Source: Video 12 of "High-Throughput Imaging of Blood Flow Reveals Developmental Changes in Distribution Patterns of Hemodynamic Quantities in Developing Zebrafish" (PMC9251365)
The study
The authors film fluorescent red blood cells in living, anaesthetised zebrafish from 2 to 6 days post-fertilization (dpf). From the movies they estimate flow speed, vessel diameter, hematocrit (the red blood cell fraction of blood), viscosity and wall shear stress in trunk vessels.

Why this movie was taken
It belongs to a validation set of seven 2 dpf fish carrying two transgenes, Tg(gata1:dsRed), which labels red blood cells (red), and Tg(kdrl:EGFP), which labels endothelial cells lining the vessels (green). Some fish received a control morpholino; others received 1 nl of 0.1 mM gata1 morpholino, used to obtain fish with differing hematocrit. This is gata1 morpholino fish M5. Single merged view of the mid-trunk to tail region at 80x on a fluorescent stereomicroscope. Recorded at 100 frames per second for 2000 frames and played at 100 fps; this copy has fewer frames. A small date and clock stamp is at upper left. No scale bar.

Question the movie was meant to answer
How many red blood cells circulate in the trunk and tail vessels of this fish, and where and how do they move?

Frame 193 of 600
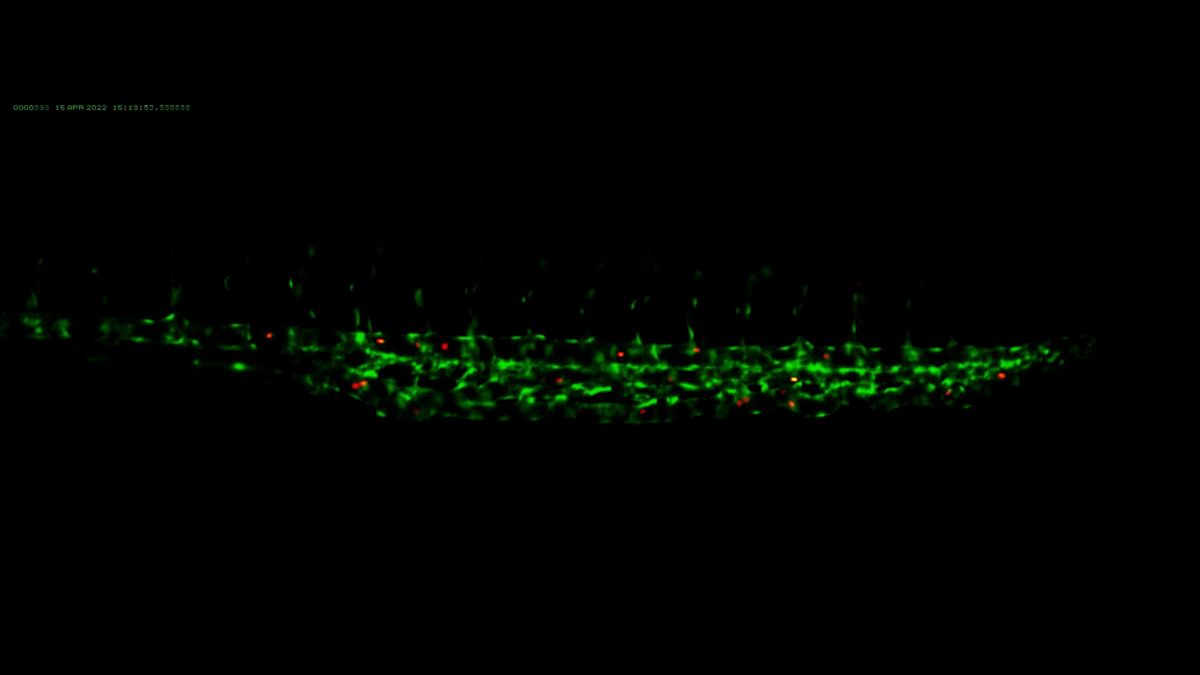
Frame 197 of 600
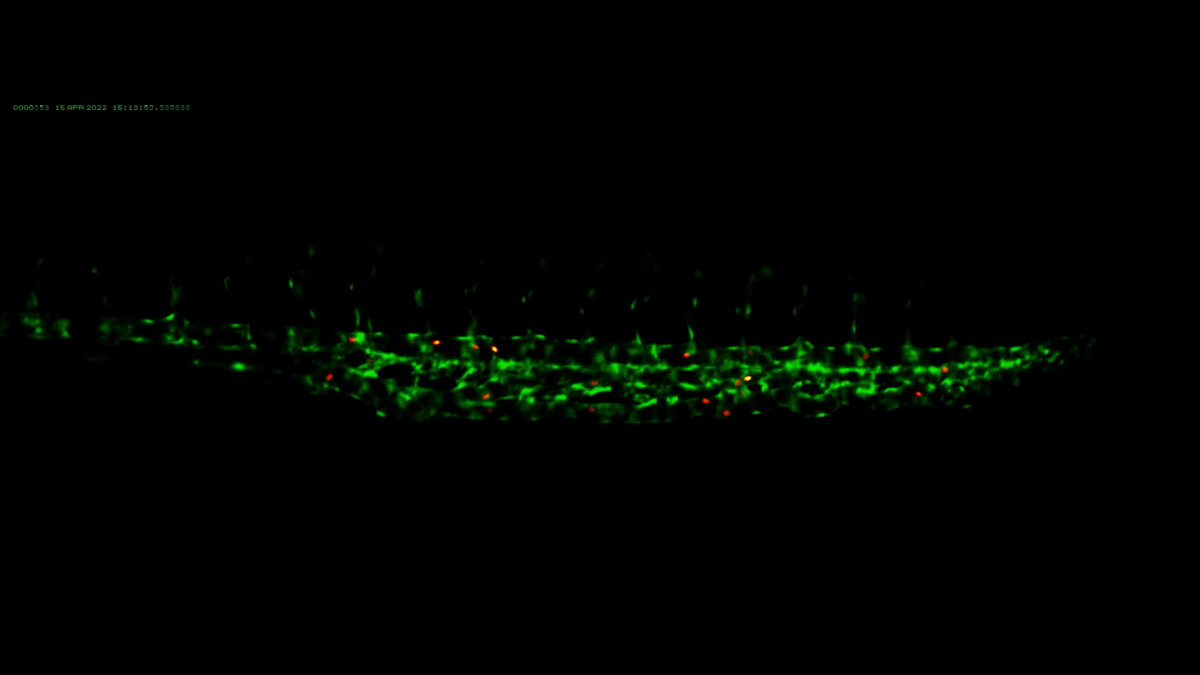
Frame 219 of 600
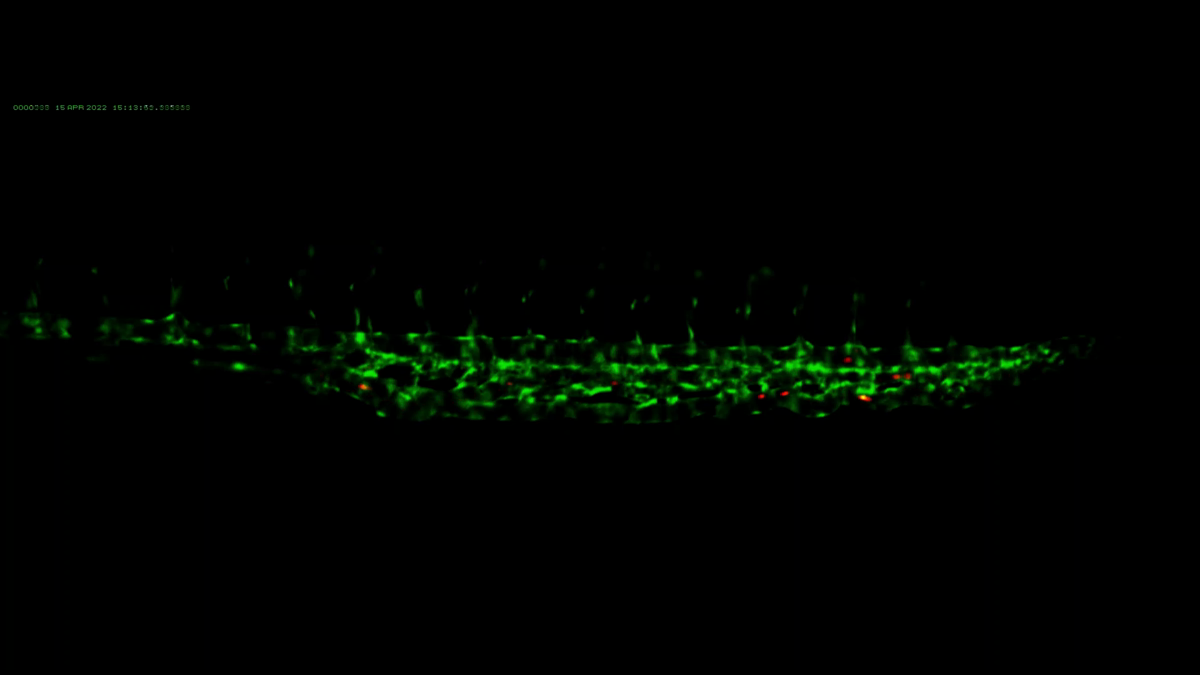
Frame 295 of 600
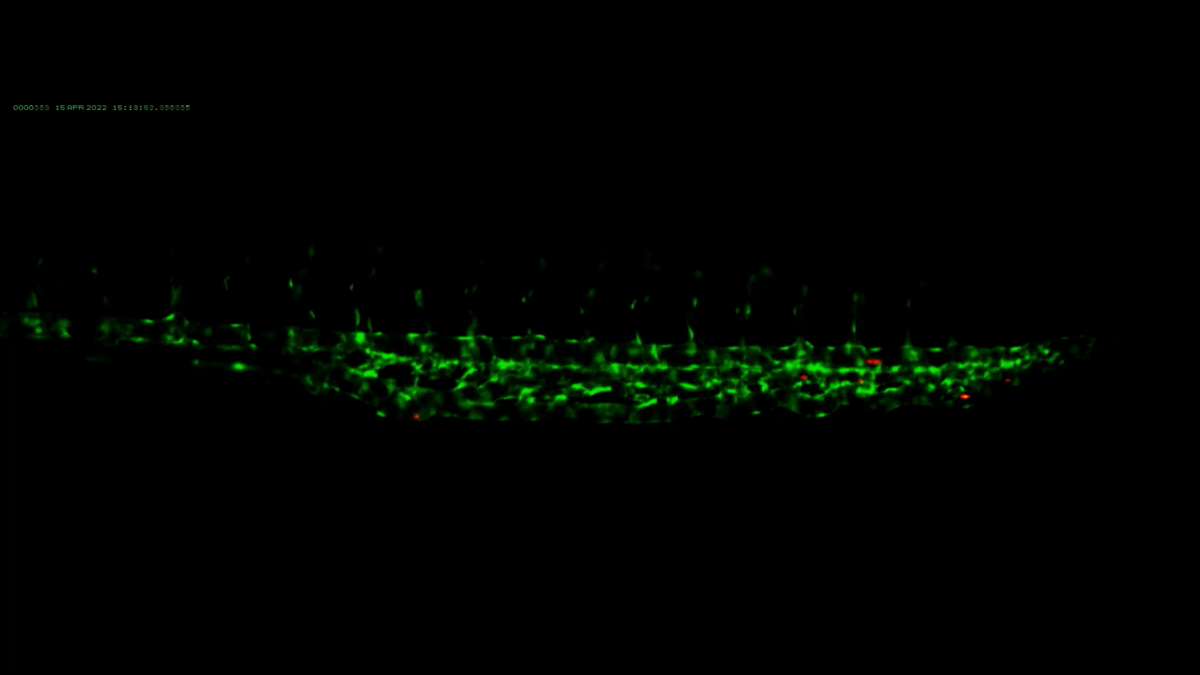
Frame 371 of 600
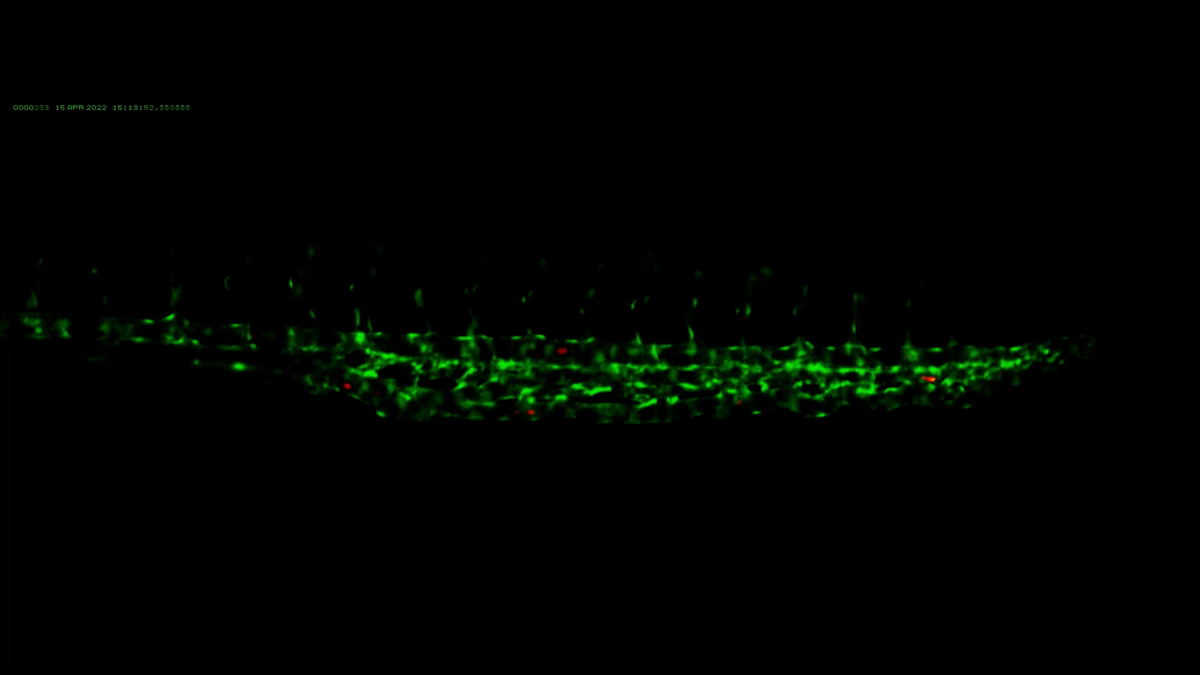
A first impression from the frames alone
All three climbing erythrocytes enter the same intersegmental vessel. In the frames, three separate erythrocytes (189-210, 533-560, 581-600) leave the dorsal side of the caudal artery into one intersegmental vessel, while all other arterial cells followed pass every branch. The first and third are caught dorsally in frames 193 and 599, and the third at the vessel base in frame 581. Each entry coincides with a systolic surge. In other embryos, intersegmental vessels become arteries or veins, and erythrocyte loss disturbs that choice (PMC6294260). Inference: in very thin blood, one vessel may be much better connected or wider than its neighbours, so erythrocytes and their effects on shear go to a single segment. With only three entries, chance plus low perfusion elsewhere remains possible.

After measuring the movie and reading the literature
Rare red cells reuse few tail side-branches
In a nearly bloodless zebrafish embryo, three of about eighty red cells passing one small side-vessel turned into it, while a fourth cell used another loop, so a few side-vessels seem to take most of the rare cells, for reasons this movie cannot show.

First, what could not be tested: there is no plasma tracer, no lumen width per vessel and only three visible entries. Why one vessel takes cells, and any effect on shear, stays open.

The three events are real. Cells entering near frames 189, 533 and 581 leave the dorsal side of the caudal artery and climb one intersegmental vessel (ISV) at x~855. Two complete the circuit down a neighbour at x~745; the third is on that path when the file ends. Exclusivity fails: a fourth cell appears in the dorsal vessel at x=928 and descends at x~905, having entered elsewhere unseen. The count is 3 of 4, or about 4% of 80 passages.

Against anything special, control-like unequal sharing puts three of four cells in one vessel 4-8% of the time. The vessel's endothelial signal is unexceptional. The link to systole is not specific, since 66% of passages fall in the fast half-cycle.

In favour, entry depends on where a cell rides. Measured upstream of the branch, 4 of 83 tracks hug the dorsal edge, and 3 of those 4 enter. At 12 other ISV bases, 21 dorsal passages gave no visible entry (P=0.0017, or 0.005-0.033 under stricter choices). The test is post hoc, some bases are venous, cells recur between gates, and depth is unseen. Still, it suggests this vessel draws a thicker edge layer than its neighbours.

Across fish, C1, M1 and M3 carry cells in most ISVs and M2 in fewer. M4, the other near-bloodless fish, sends 6 ascents into two ISVs; control-like sharing gives that with P=0.004-0.015. For M5 alone the same statistic is 0.07-0.12.

Two earlier arguments of mine are withdrawn. Entries are not demonstrably scarcer than cell number predicts, as M2 is lower still by tracker. M5's ISVs are not shown to be narrow: the single one measured is about 13 um by EGFP, and its counted hematocrit roughly equals the artery's.

The source notes sporadic ISV flow and plasma skimming but, where I read, does not count entries per vessel. PMC10721208 is nearest: it relates hematocrit to ISV diameter in gata1 morphants and models partitioning. PMC6294260 reports venous-ISV defects without erythrocytes.

I favour near-wall capture by a few strongly drawing ISVs (50%), with ordinary unevenness close behind (30%). It is a modest new case of known red-cell partitioning.

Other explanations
1. Ordinary, control-like unevenness plus few events, about 30%. For: P=0.04-0.08 for 3 of 4 in one vessel; C1's busiest ISV takes 26% of its tracked ascents. Against: 3/4 vs 0/21 dorsal passages; M4's 6 entries in 2 ISVs (P=0.004-0.015).
2. Detection bias, about 12%: out-of-focus or far-side ISVs carry unseen cells. For: the fourth cell's ascent was invisible; cells in the dorsal view vary strongly in brightness. Against: the same optics show ISV cells along the whole trunk in C1, M1 and M3.
3. Pure chance among equally open ISVs, about 8%. For: P=0.056 with 8 equal arterial ISVs. Against: the dorsal-passage contrast and M4.
4. Sub-cause, untested and not scored separately: too few venous outlets. For: gata1 knockdown gives venous-ISV remodelling defects (PMC6294260), and both M5 cells followed drain through a neighbouring descending ISV. Against: no outlet was visualised.
5. Fixed specks, repeated frames or compression: rejected for the 3 entries (frames all differ; positions move continuously). Stationary blinking specks at (343,227-237) and (771,288) are not cells entering.

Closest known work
Nearest: PMC10721208 (opened in passages), same approach in 7 gata1 and 8 control morphants at 53-57 hpf. Same: low-hematocrit trunk network, red-cell partitioning modelled, ISV diameter related to hematocrit (aISV p=0.046, vISV p=0.036), arterial flow maintained. Left as new: which ISVs take the rare cells, and that dorsal-edge cells pass other bases but enter one. 
PMC6294260 (opened in passages): erythrocyte loss by gata1 or tif1g knockdown gives venous-ISV remodelling defects; the passages read do not track cell choice between ISVs.
PMC9251365 (source, opened): sporadic ISV flow and plasma skimming.
Abstracts only: PMC8220266 (heterogeneous red cells in simulated developing mouse retina), PMC10385109 (ladder-channel partitioning), PMC11480766 (low-hematocrit bifurcation), PMC6737902 (ISV artery/vein balance).

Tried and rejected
Claims of scarce entry and undersized ISVs in M5: withdrawn after hand recount and Figs S5/S8. My first dorsal test sampled at the branch itself, where suction could bias it; repeated 10-50 px upstream. Repeated frames: none. Blinking specks: stationary. First cross-fish counter had wrong artery positions, discarded; the corrected one caught 2 of 3 visible M5 ascents and 1 of 6 in M4, so M4/M5 are hand counts from track lists and images and other fish are probably undercounted. Specific systolic coupling: not shown. Endothelial brightness: not exceptional.

